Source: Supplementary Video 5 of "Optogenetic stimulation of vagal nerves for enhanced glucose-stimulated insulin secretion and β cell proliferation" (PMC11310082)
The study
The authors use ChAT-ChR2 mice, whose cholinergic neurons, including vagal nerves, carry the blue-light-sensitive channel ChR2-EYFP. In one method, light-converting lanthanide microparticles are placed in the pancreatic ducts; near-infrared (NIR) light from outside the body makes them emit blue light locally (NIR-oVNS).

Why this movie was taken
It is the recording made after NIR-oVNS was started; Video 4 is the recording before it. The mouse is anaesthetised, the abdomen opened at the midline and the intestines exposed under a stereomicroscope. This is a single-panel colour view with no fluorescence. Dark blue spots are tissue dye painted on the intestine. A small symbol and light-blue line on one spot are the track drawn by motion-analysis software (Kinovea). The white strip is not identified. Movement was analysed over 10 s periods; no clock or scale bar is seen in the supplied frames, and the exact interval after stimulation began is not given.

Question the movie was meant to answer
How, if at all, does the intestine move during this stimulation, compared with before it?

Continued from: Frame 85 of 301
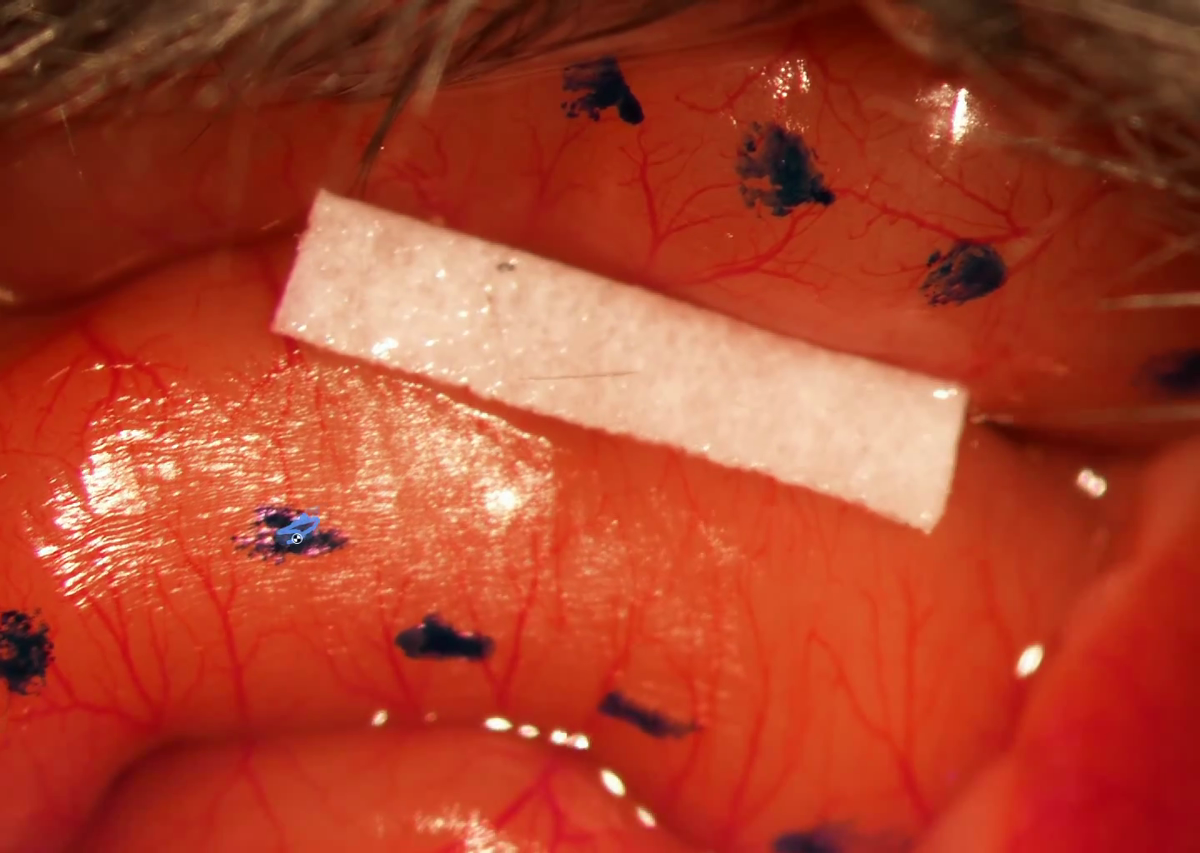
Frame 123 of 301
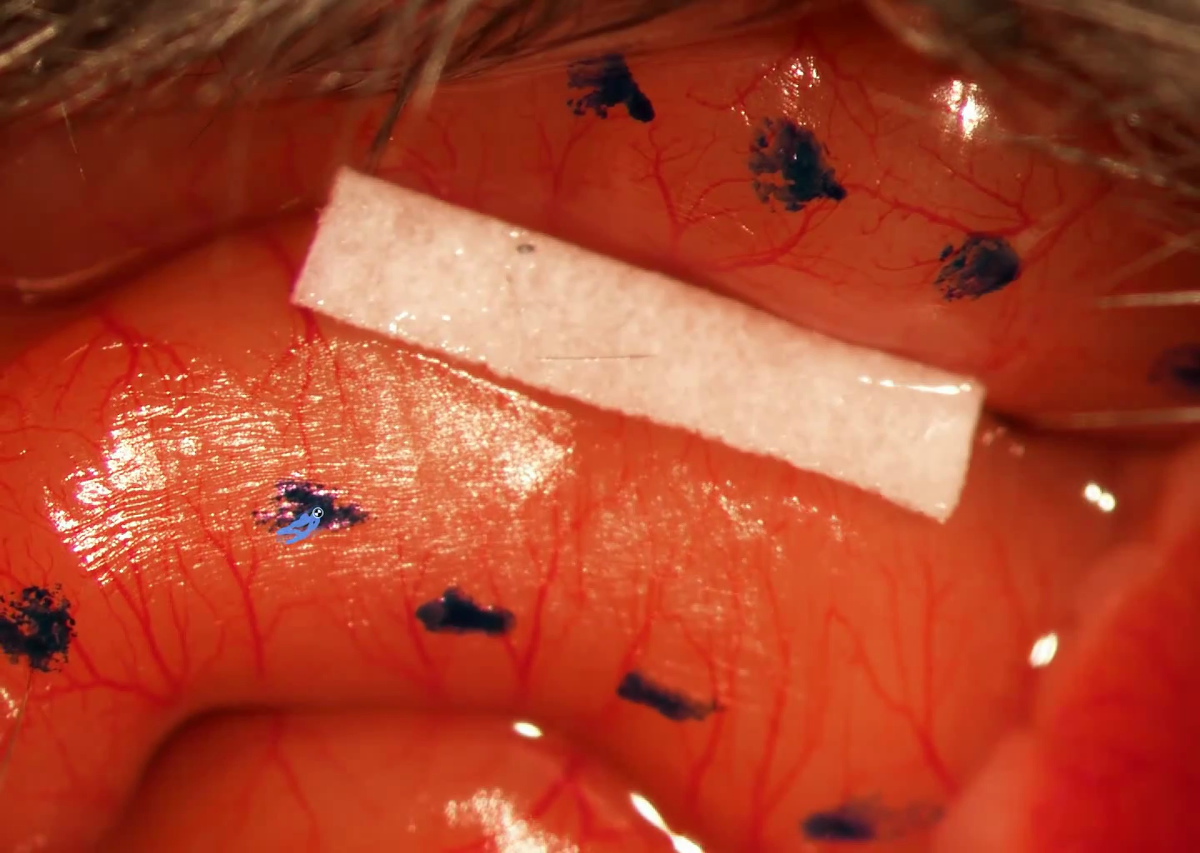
The central loop now makes a slow shift back toward its neighbour, with one more breath-like slide superimposed. The tracked wall advances, dips back briefly about midway, then recovers and goes beyond its earlier position. That dip comes about as long after the last slide as earlier slides were spaced, strengthening the breathing explanation. The slow creep has turned round, so one-way settling, which I suggested earlier, no longer explains it well.

The neighbouring loop moves much less. The central loop's sideways shift is larger away from the curve than near it, and the strip rotates too, so the segment pivots rather than simply translates. The adjoining loop inside the bend moves the same way, while its glints merge and migrate without resetting after the breath. Its wall is probably tilting slowly; altered filling or tone there, or a mesenteric pull, could carry the central loop.

Central dye spacing remains nearly constant and no ring forms, so slow active contraction is possible nearby but not shown in the marked wall, and vagal drive remains unproven.

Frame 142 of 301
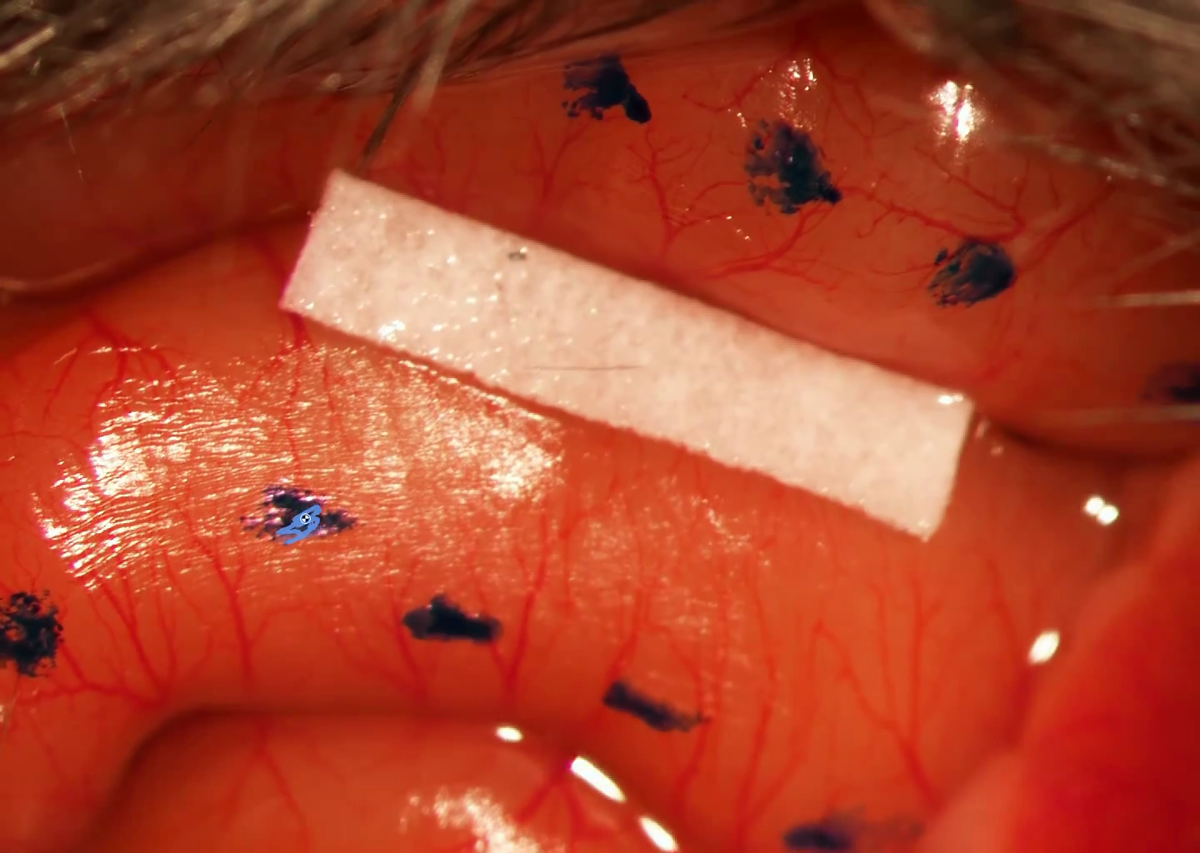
The gut has taken another breath-like rock, and the central loop's slow sideways drift appears to be turning around again. The marked wall creeps slightly toward its neighbour, nearly halts, then slides back quickly, along its axis and inward, and has begun to recover by the current frame. This slide arrives close to the spacing of the earlier ones, so breathing remains its best explanation.

The recovery is incomplete: most of the axial position has returned, but the wall keeps a displacement away from the neighbour, toward the inner side of the bend. That offset is similar along the loop, slightly larger nearer the curve, and the strip keeps turning the way it did before, so this is not a simple reversal of the last pivot. The adjoining loop's glints separate before the fast slide, so its wall was probably already tilting. Changing tone or filling there could rock the central loop back and forth, although the unfinished breath may still contribute.

Dye spacing is essentially unchanged and no ring forms, so the marked muscle shows no resolvable shortening, and vagal drive remains unproven.

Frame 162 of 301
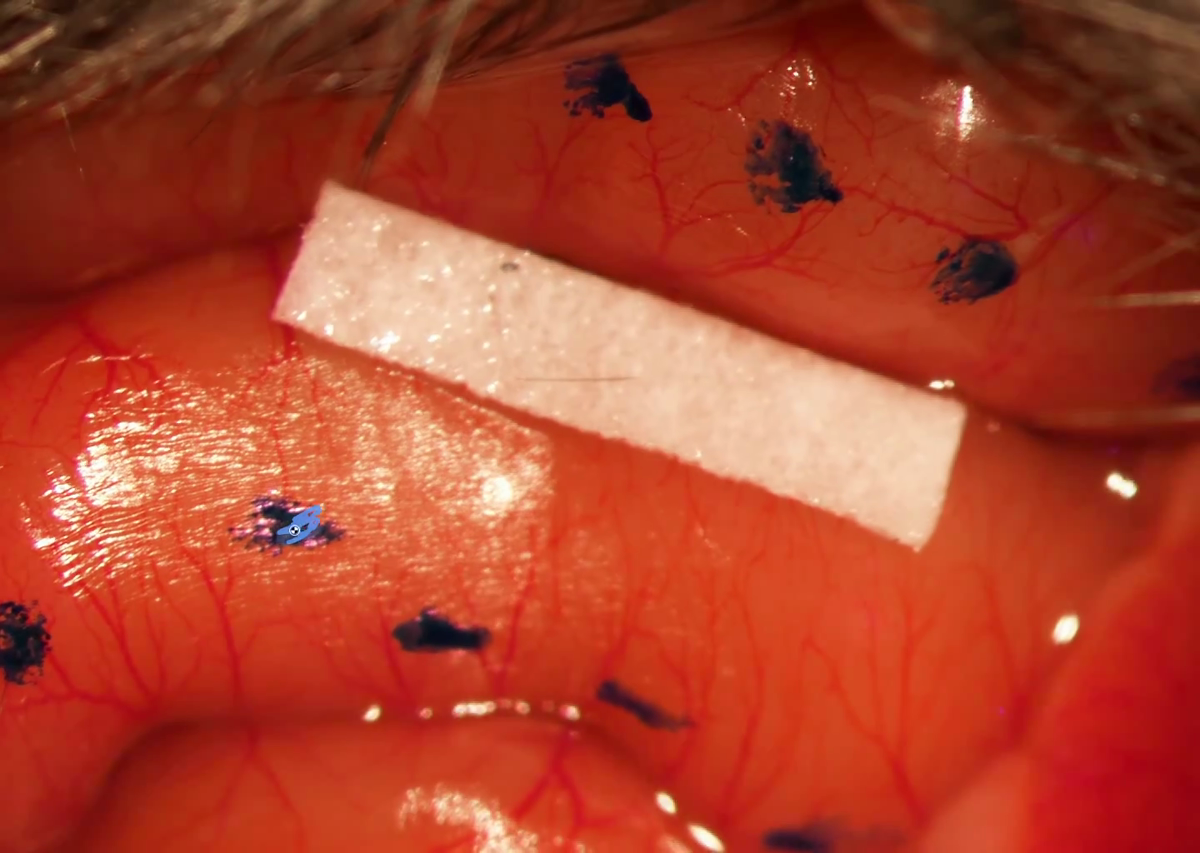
The central loop is slowly bending as well as shifting, while the breath-like motion pauses. Its tracked wall finishes a small recovery, then creeps away from the nearly stationary neighbouring loop, quickest at first and then slowing. I had allowed that the unfinished breath might explain this offset, but the offset grew after the recovery ended, so a separate slow process is more likely.

The movement is also not a rigid pivot. The dye spot where the loop starts to curve slides along the wall with little sideways shift, while the marks on either side move inward, so the bend sharpens slightly. Meanwhile the adjoining loop's glints spread along its crest and outward around the bend. Its wall is probably rolling, perhaps with changing tone or contents, and levering the central loop, though tilt alone could look similar.

Central dye spacing changes little and no ring forms, so the marked muscle still shows no clear contraction, and a link to vagal drive needs the pre-stimulation comparison.

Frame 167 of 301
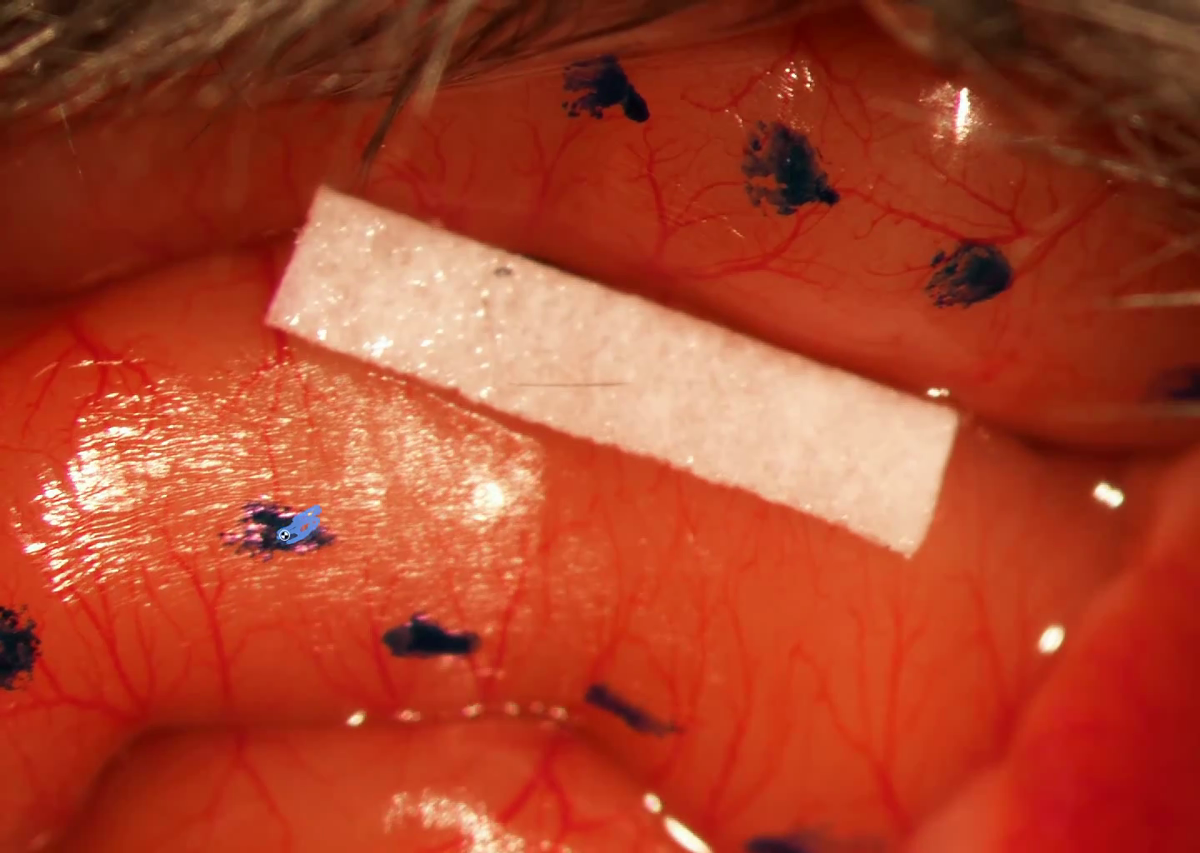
The gut takes another breath-like rock, ending the pause in which slow bending had stood out. The central loop slides quickly along its axis for about three frames, halts, and by the current frame has begun to spring back. The slide arrives close to the interval separating earlier ones, and so prompt a reversal suits a breath better than a sustained pull from a contracting hidden loop. The neighbouring loop follows by roughly half as much, consistent with its tighter tethering.

The three central dye spots and the strip travel nearly together, with spacing preserved and no ring, so the marked longitudinal and circular muscle shows no resolvable shortening. This shared movement adds no clear further bending. Glints around the curve and on the adjoining loop travel farther than the dye, probably because the curved walls tilt as they are pushed.

The recoil is unfinished, so whether the slow inward offset persists cannot yet be judged, and nothing here points to vagal drive.

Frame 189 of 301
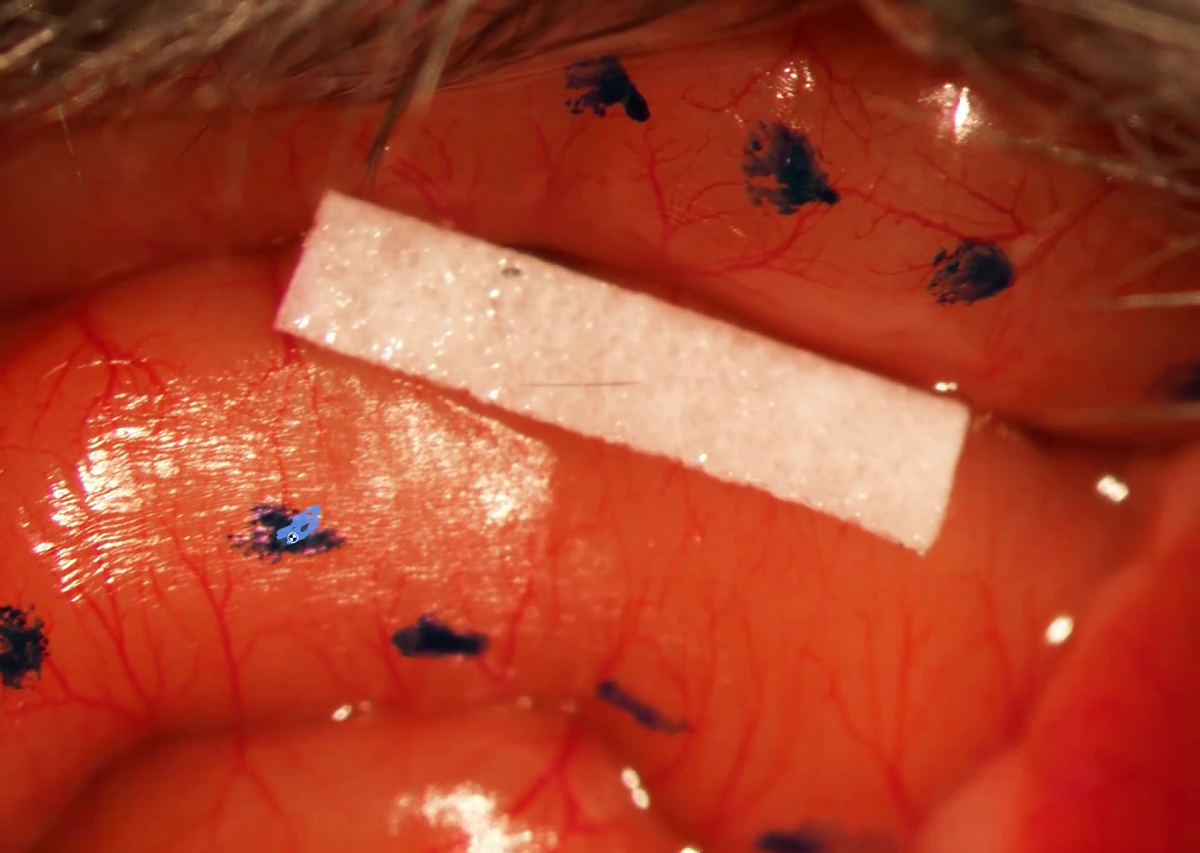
The breath-like rock runs to completion, and the next one is just beginning. The central loop springs back along its axis within a few frames, then almost stalls with only a slight further creep, while the neighbouring loop recovers less and then barely moves. By the current frame, both have begun sliding back again, close to the usual interval after the last slide. This repetition supports breathing over an intrinsic contraction of either loop.

The recoil leaves a small pivot: the three central dye spots move nearly equally along the loop, but the tracked wall tips slightly inward while the part near the curve and the strip's end shift toward the neighbour. The earlier inward offset is therefore not simply growing. The glints bordering the adjoining loop break up and shrink, suggesting its wall tilts too, perhaps under a mesenteric pull or altered filling.

Central dye spacing is preserved and no ring forms, so neither muscle layer visibly shortens. Regular passive rocking remains the clearest motion, and it says nothing about vagal drive.

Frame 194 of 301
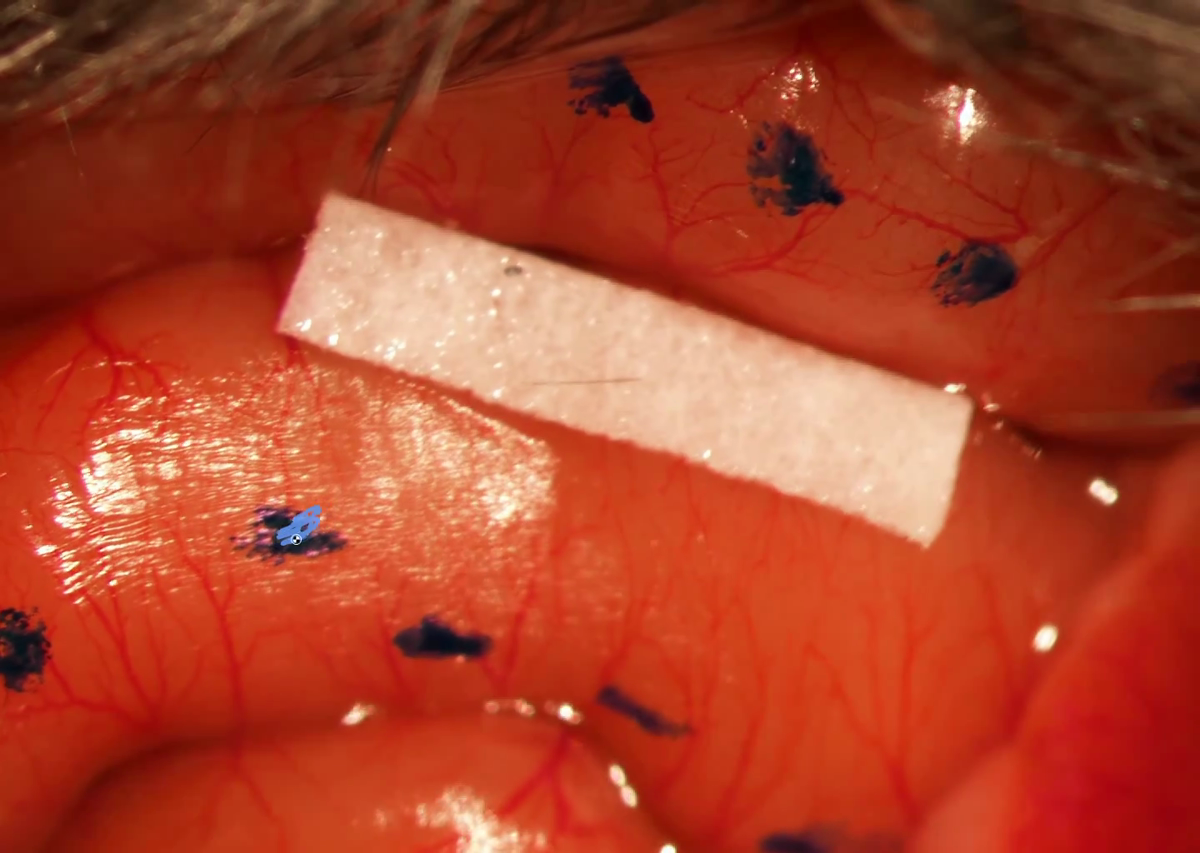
The breath-like rock reverses again within a few frames. Both loops slide back for about two frames, pause and recoil, with their dye marks ending at or slightly beyond where they began. The neighbouring loop travels about as far as the central loop this time, so its usual lag is not fixed. A shared push and prompt release still fit breathing better than either loop contracting.

A slower change near the bend outlasts the recoil. Glints around the curve return only partly, new ones appear in the crease beyond the strip, and those on the adjoining loop's crest multiply. These walls have probably rolled or bulged slightly, through altered filling, tone or mesenteric pull, although the breath may not have fully settled.

The strip's end swings toward the neighbour while the central dye marks do not follow, so I was wrong to treat strip rotation as reliable evidence that the loop pivots. Central dye spacing barely changes and no ring forms; vagally driven contraction remains unshown.

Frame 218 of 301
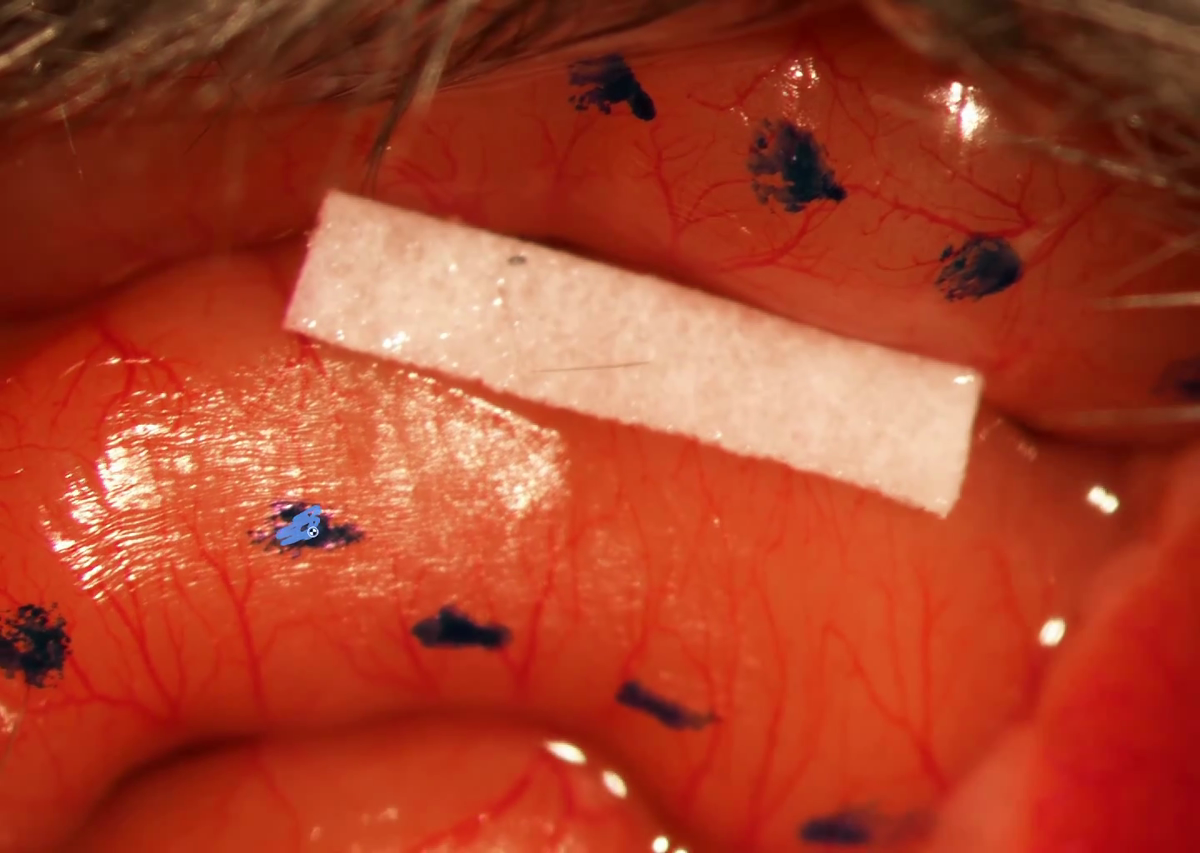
The central loop slowly recovers from the breath-like rock while the adjoining loop inside the bend changes posture beneath it. The marked wall creeps along its axis and slightly toward its neighbour, quickest at first and then slowing, and the neighbouring loop barely follows. In the last few frames both loops slip back slightly. This is about when another slide is due, but it is too small to confirm a new breath.

The broad glint on the adjoining loop's crest fades early, and its rim glints merge toward the bend and do not re-form during the quiet phase. Its surface vessels appear to move away from the central loop, so this wall is probably rolling or sinking. Emptying, altered tone or mesenteric pull could each do this, and surface shape alone cannot choose between them.

The three central dye marks keep nearly the same spacing and no ring forms. The marked muscle therefore shows no resolvable shortening, and vagal drive remains unproven.

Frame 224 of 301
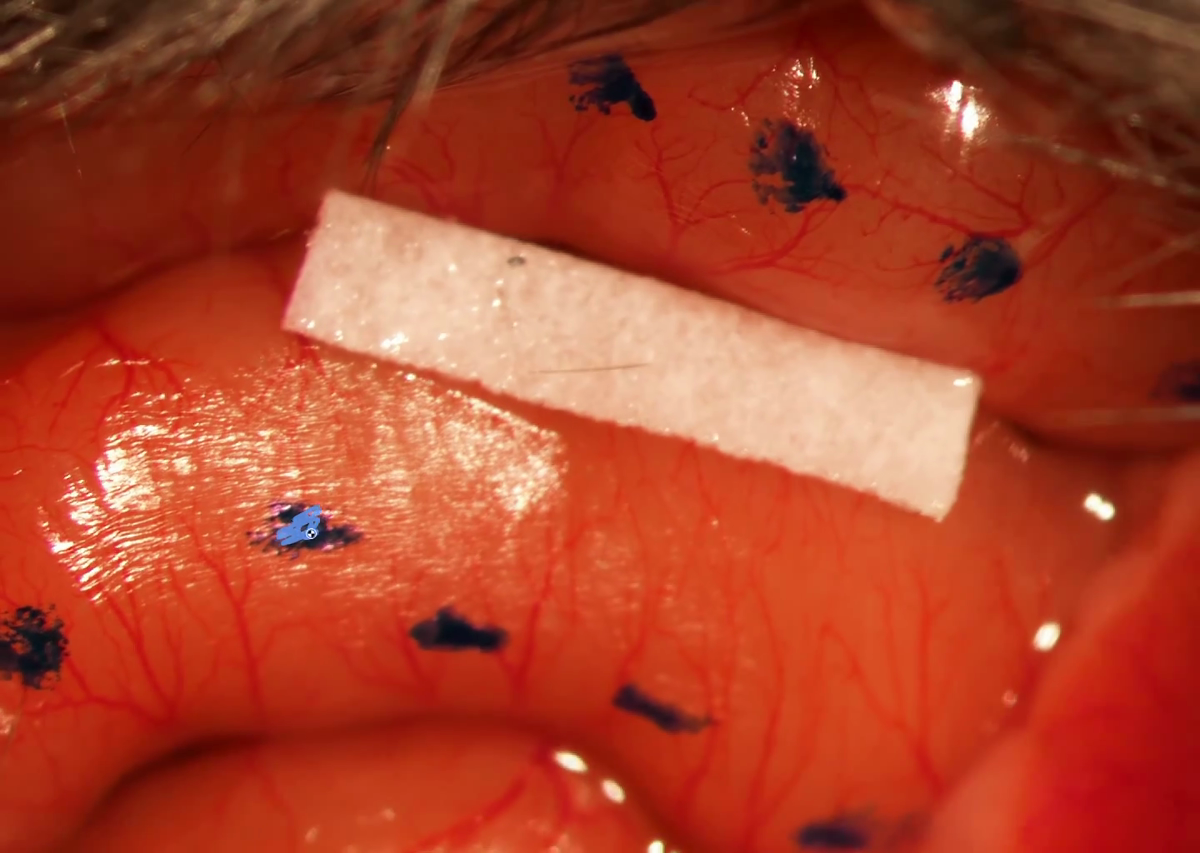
The breath-like rock I could not confirm last time has now happened: the small slip was its beginning. Both loops slide along the central loop's axis for about three frames, turn, and spring back just as quickly. The neighbouring loop travels almost as far as the central loop and returns to its starting place, whereas the central dye marks stop slightly short.

The turnaround again falls at nearly the usual interval. If the 301 frames span 10 s, that is about one cycle every 0.9 s, a plausible breathing rate under anaesthesia. Mouse small-intestinal slow waves are usually reported to be slower, roughly 30–40 per minute, so pacing by interstitial cells of Cajal is a weaker explanation for this rhythm.

Glints around the bend and on the adjoining loop remain slightly displaced, so those walls have probably not finished recoiling. Central dye spacing is preserved and no ring forms, so neither muscle layer visibly shortens and no vagal effect is shown.

